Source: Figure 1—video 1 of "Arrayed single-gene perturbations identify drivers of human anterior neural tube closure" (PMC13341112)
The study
The authors grow human pluripotent stem cells as hexagonally arranged 3D epithelial cysts, differentiate them into organoids as an in vitro model of human anterior neurulation, and use the model to test the roles of single genes in tissue shape.

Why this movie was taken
It is part of the basic description of the organoid model, before any gene knockdown. Seven organoids, one central and six outer, were grown from 250 µm diameter micropatterns with 100 µm edge-to-edge gaps. They had two days of BMP, TGFβ and WNT inhibition, then BMP4 with continued TGFβ and WNT inhibition. Grey signal is actin, labelled live with SiR-actin (50 nM, 24 h before imaging). The exact line is not stated for this movie; the study uses H1 human embryonic stem cell lines. The caption gives hours 0–7 after BMP4, one frame per 30 min, but the file has about 26 distinct frames, which fits the companion movie better (hours 9–33, one per 60 min), so the timing is unsure. The caption gives a 300 µm scale bar; none is seen in the first or last frame.

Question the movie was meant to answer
Do the shape of the organoids and their actin signal change over time after BMP4 addition, and if so how and where?

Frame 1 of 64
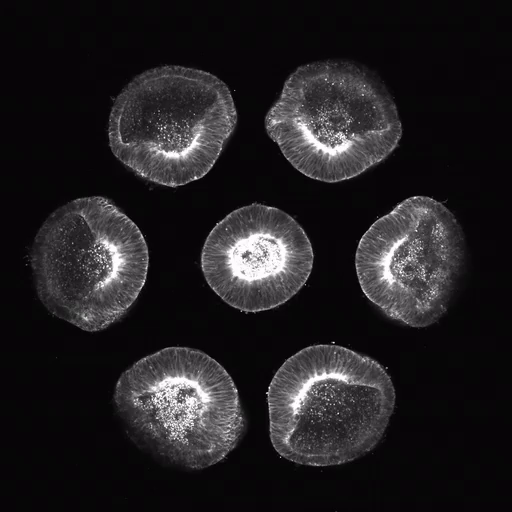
Each organoid is a closed epithelial cyst, with cells standing side by side around a lumen, apical ends inward and basal ends outward. SiR-actin labels the cortical filaments, so the radial striations are the lateral borders of tall, probably pseudostratified cells, and the intense inner rim is apical actin. In a related human micropattern model, BMP4 given after neural induction makes edge cells non-neural and leaves central cells neural (PMC9033270). BMP4 here probably imposes the same choice on ectoderm held for two days under BMP, TGFβ and WNT inhibition.

The tissue is already patterned in shape. In all six outer organoids, the wall facing the central one is thick, with tall cells and strong apical actin, which is where actomyosin could constrict apices. The outward wall has weaker apical actin, and where the section cuts it cleanly it is thin, with shorter cells around a wide lumen. The central organoid, surrounded on all sides, is tall-walled all round, with a small actin-rich lumen. The 30 min schedule puts this at about hour 0 of BMP4, so the asymmetry was probably laid down during the inhibitor days. Neighbours on one side only could have caused it, through crowding, depletion of factors or shared secreted signals, and BMP4 would then act on walls that already differ. Actin alone cannot confirm fate. The luminal puncta are probably shed apical material or debris.

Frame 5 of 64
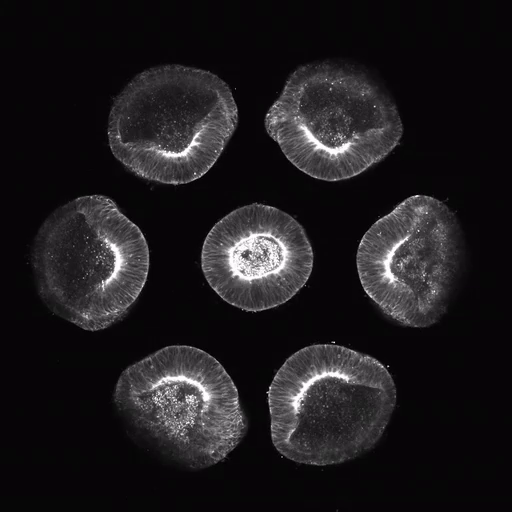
The epithelium holds its pattern over this short interval, a single time point of about 30 min. In each outer organoid, the cells of the wall facing the centre stay tall and keep their apical actin belt, and the central organoid keeps its all-round tall wall and its lumen size. The asymmetry therefore looks like a maintained difference in cell height and apical actin, not a passing contraction, which would be expected to narrow the lumen or deepen the curvature of the wall.

The actin puncta in the lumens fade while the apical belt persists, so the belt now stands out as a narrow, continuous line. Loose shed material could be settling or breaking down while the attached cortex is continually renewed. However, lateral borders in nearly all the organoids dim too, and the thin outward wall of one organoid loses its crisp apical outline, so bleaching, dye loss or a slight section shift could explain much of the fading. It is not good evidence that cells are losing actin.

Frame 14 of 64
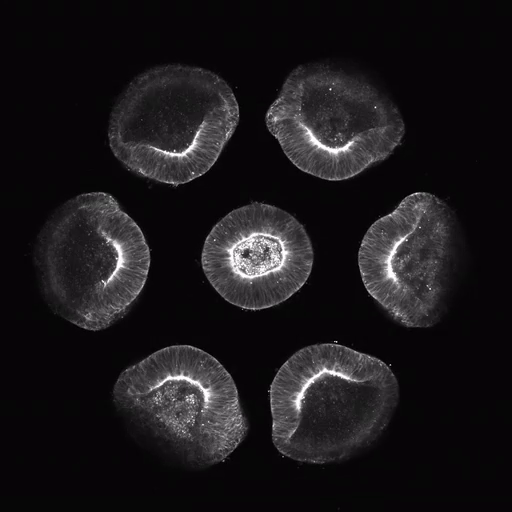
The outer organoids are starting to change shape, so the pattern is no longer only being maintained. Their tall walls stay put while the weaker-actin outward wall begins to withdraw from the section, most in the organoid with the steepest flank, which shortens by about an eighth from inward to outward side. The apical surfaces of the tall walls change from smooth arcs to straighter runs meeting at a bend, clearest in the lower organoid with the wide, clear lumen. The central lumen likewise shifts from oval towards polygonal, with little change in size. At the flank of some tall walls the curvature reverses, and in the steepest the apical line extends along the shoulder.

Local apical constriction at the bends, with tension straightening the belt between them, could produce this shape. It resembles hinge formation in neural plates, but myosin is not labelled, and unequal growth or falling lumen pressure could contribute. The outward wall may be doming out of the section or sinking inward. Luminal puncta fade further. The belt looks thinner mainly because its brightest, overexposed part is dimming, so this is not evidence of a tauter cortex.

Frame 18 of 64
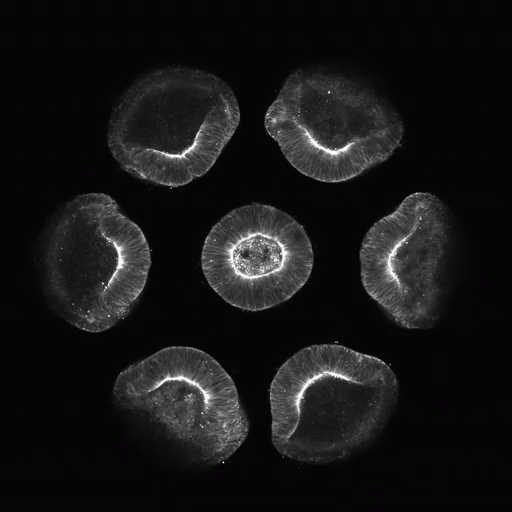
The outward walls of the outer organoids go on withdrawing from the section, most clearly in the organoid with the steepest flank and the lower one with the cluttered lumen, while the tall walls bend only slowly and their cells stay about as tall as before. In the organoid with the steepest flank, the apical belt now runs as two fairly straight arms meeting at a shallow angle, with its far arm traceable further, while the basal surface facing the centre flattens. The opposite outer organoid's belt also runs straighter and further along one arm. Sustained actomyosin tension along connected apices could straighten the belt this way. A small focus shift is just as likely, because several belts also become crisper within this one 30 min step.

The bend in the lower organoid with the wide, clear lumen is now slightly rounder, which weakens my earlier comparison with hinges: these bends may be shifting balances of tension, growth and lumen pressure rather than fixed sites of constriction.

The central organoid's lumen and wall barely change, so bending is not accompanied by visible constriction there. Luminal actin fades again, most in the cluttered lower organoid and the central one, probably by clearing or drifting out of focus.

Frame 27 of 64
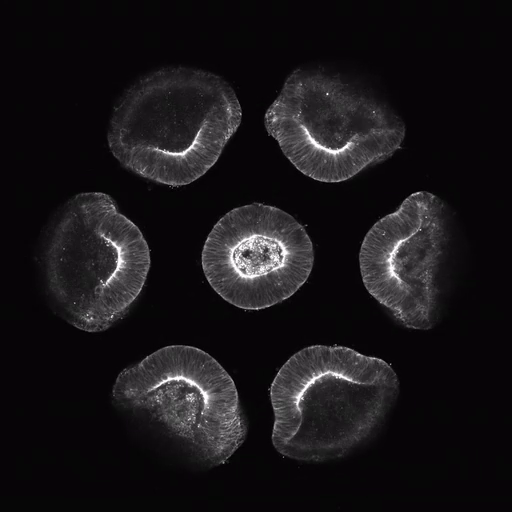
The edges of the tall walls are now folding, while their middles keep their cell height and inward apical belt. In the lower organoid with the wide, clear lumen, one flank dents inward basally and its apical surface bulges into the lumen, so curvature reverses just beyond the strongest apical actin. In the organoid with the steepest flank, the apical line also sweeps further around the shoulder. The outward walls continue to withdraw from the section.

The apically tense tall wall probably curls while the weaker-actin epithelium beside it buckles, though growth or a focus shift could contribute. These shoulders resemble the edges of neural folds, but without fate markers that is only an analogy.

The central organoid's lumen becomes more angular and begins to narrow along its short axis, by about 7%, as the wall there grows slightly taller; its long axis holds. Taller cells taking up lumen space, or loss of luminal fluid, would fit. Its luminal material brightens against its own wall, as does that of the cluttered lower organoid, which argues against simple clearing. The wider lumens also brighten a little at the same time, so some of the rise may be a small change in section or illumination rather than accumulating actin-rich material.

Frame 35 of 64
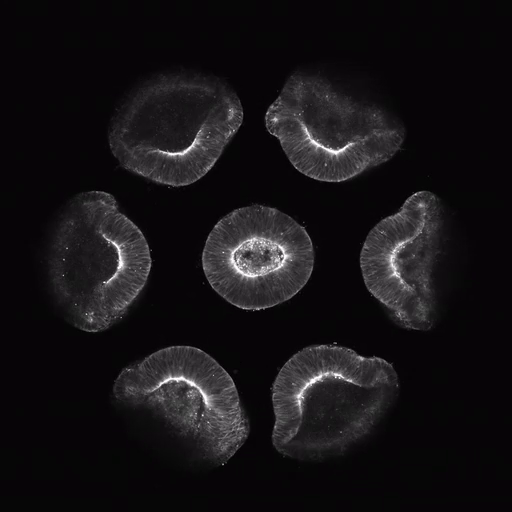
The margins of the tall walls are curling into rounded lobes, so folding now concentrates where tall epithelium meets the weaker-actin wall. Several outer organoids carry such a lobe, and in the upper organoid with the ragged lumen and the lower one with the wide, clear lumen, a sharper basal notch sets it off. Small actin foci appear within some lobes, possibly tightly gathered apices, though dividing or dying cells or a changed section could look similar. The tall middles keep their height, so the junction probably bends through mismatched tension or growth between the two tissues.

The flank dent in the wide-lumened lower organoid holds its basal depth although its apical bulge becomes smoother, so it behaves as a lasting fold whose apical side relaxes. The outward walls withdraw further from the section.

The central lumen returns to a smooth oval, which weakens my reading of sustained uneven tension there. It is flatter because it keeps narrowing along its short axis while its long axis is unchanged, and the wall bordering its flat sides thickens slightly. Its contents dim, so continued accumulation of shed actin is not supported either.

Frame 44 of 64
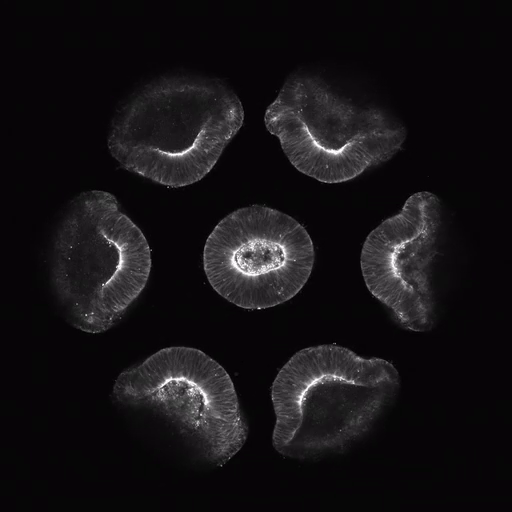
The outer organoids keep folding at about the same slow pace, with the tall walls holding their cell height and inward apical belts while most basal notches beside the lobes deepen and the outward walls withdraw further from the section. In the organoid with the steepest flank, the notch on the opposite margin deepens too, and the compact actin focus in the lobe gives way to a line running down toward the apical belt. That favours apices lining a narrow fold over a lone dividing or dying cell, though a small focus shift could also bring the line into section. In the wide-lumened lower organoid, the far arm of the belt flattens and can be traced further toward the lobe.

The central organoid's lumen narrows again along its short axis, by about 8%, with little change in overall size, so its wall is thickening inward on two sides. It also gains a small cluster of actin puncta within its tall wall, possibly fragments of dying cells. Its luminal contents brighten against the wall, and those of the cluttered lower organoid become more granular, so shed material may be concentrating as the lumen shrinks, with movement and focus adding to the fluctuations.

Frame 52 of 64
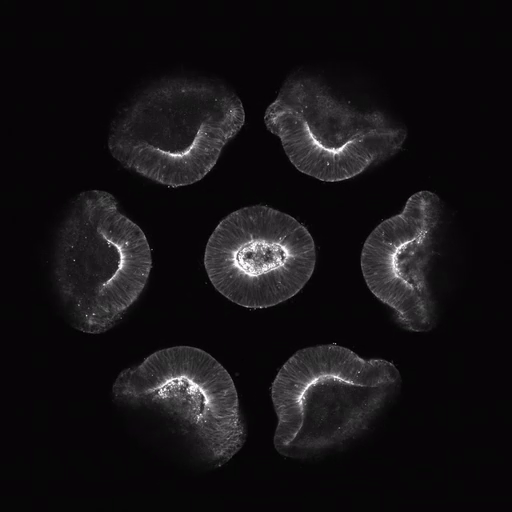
The tall walls curve further in several outer organoids and their marginal lobes stand out more clearly, so folding continues slowly. In the organoid with the steepest flank, the lobe is rounder and more sharply pinched off basally. The upper organoid with the wide lumen gains a clearer basal notch and a more sharply curved apical belt. Continued apical tension in the tall wall, set against a less contractile margin, probably drives this, though growth or section changes could contribute. The outward walls recede a little more.

In the cluttered-lumen organoid, a basal cleft opens beside the lobe within one 30 min step and partly flattens by the next, remaining somewhat deeper than before. All the organoids brighten in the same step, so a brief change in section is as likely as a reversible buckle. Its luminal actin ends up coarser and concentrated near the belt, probably as shed material is compacted.

The central organoid keeps its tall wall, and its lumen narrows slightly and tapers at one end. Its cluster of wall puncta disperses, compatible with debris clearance or movement out of the section.

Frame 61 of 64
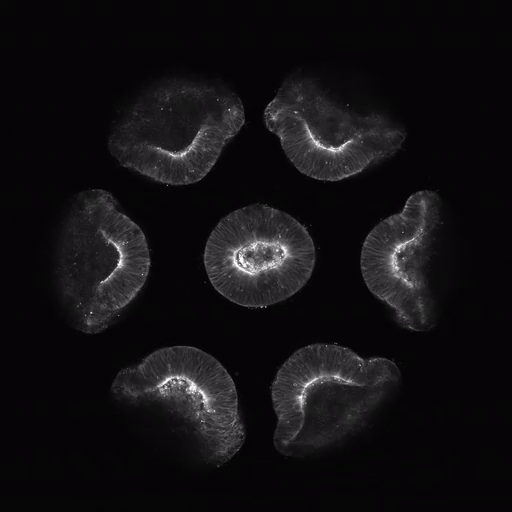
The outer organoids keep their folded shape and tighten locally at the tall-wall margins, while their outward walls go on receding from the section. In the wide-lumened lower organoid, the basal dip beside the lobe sharpens into a narrow notch. In the organoid with the steepest flank, the actin line inside the lobe joins the apical belt more continuously, which supports my reading of apices lining a fold over an isolated cell. The junction between tall and weaker-actin epithelium is therefore probably still bending slowly, though a small section change could also reveal more of it.

SiR-actin dims in the belts, the lateral borders and the luminal contents of nearly all the organoids together, mostly late in the interval, when fine detail also softens slightly. Because cell height and curvature persist, bleaching or focus drift is likelier than loss of apical contractility. The central organoid keeps its tall wall and nearly its lumen size, so the clear shape change lies in the margins and outward walls of the outer organoids.

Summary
Each organoid is an epithelial cyst whose cells line a lumen with actin-rich apices. The file holds 15 distinct images, which matches hours 0–7 after BMP4 at 30 min steps; the companion movie holds 25, matching hours 9–33, and shows more folded organoids. At frame 1 (hour 0), the outer organoids are already polarised: tall cells with strong apical actin face the centre, and a weaker-actin wall faces outward. The central organoid is tall-walled all round. This asymmetry is present at the start of BMP4 treatment, so it probably arose during the inhibitor days, perhaps because neighbours lie on one side only.

By frame 14 (hour 1.5), the tall walls bend and the outward walls begin to withdraw from the section. By frame 27 (hour 3) flanks indent, and by frame 44 (hour 5) marginal lobes are distinct. Most basal notches keep deepening to frame 61 (hour 7), when the tall walls are crescents and much of the outward wall has receded. Tall-wall height stays within roughly 10% in most outer organoids. Apical tension against a softer margin could drive this folding; growth and lumen pressure remain alternatives. The central lumen narrows by about a quarter along its short axis, with the long axis nearly fixed, as the wall thickens inward.

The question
Shape clearly changes over time and by position. Outer organoids go from rounded cysts (frame 1) to crescents with marginal lobes and notches (frames 27, 44 and 61), always with the tall side facing the centre. Their inward-to-outward extent in the section falls by about 12–37%, whereas the central organoid's diameters change by no more than about 5% and only its lumen flattens. The place of strong actin does not change: apical in the inward walls and all round the central lumen, from the first frame. Lateral signal falls by about a third to a half, gradually over the whole movie, while luminal signal falls most in the first two hours. Apical signal relative to lateral is maintained, or rises in most outer organoids, between frames 18 and 57, so the fall is not a selective loss of apical actin. Bleaching or dye loss could explain it, and the companion movie also dims early before levelling off. The movie therefore answers shape clearly within this section, actin location partly, and true actin amount not at all. There is no untreated control, so BMP4 dependence is untested.

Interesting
1. The outward wall recedes from the section in all six outer organoids, most in the steepest-flanked, cluttered-lumen and ragged-lumen ones. In the companion movie the outer side is blurred or faint at hours 12–18, then appears as a continuous thin, actin-lined sheet around the tall tissue by hours 23–33. The wall therefore probably persists and moves through the section, rather than collapsing for good. Confidence is moderate. Volumetric imaging with a membrane reporter and lumen dye would test it.

2. Folds form at the border between tall and weaker-actin epithelium, while the fully tall central organoid forms none. Folding may need a mechanical or fate boundary; in frog embryos the neural plate drives the movement of the surface ectoderm coupled to it (PMC9340557). Confidence is moderate for the location, low for the cause. Laser cuts, myosin inhibition and fate reporters could test it, as could isolated organoids with or without BMP4.

3. Luminal actin-rich material persists in the central organoid and beside the belt of the cluttered lower one, but largely disappears from the wider lumens. In the central lumen it dims relative to the wall for about two hours, then recovers unevenly as the lumen narrows, as expected if shrinking space concentrates shed material. Confidence is low, because some brightening is shared by all the organoids. A death reporter and injected fluorescent dextran would distinguish shedding, cell death and leakage.

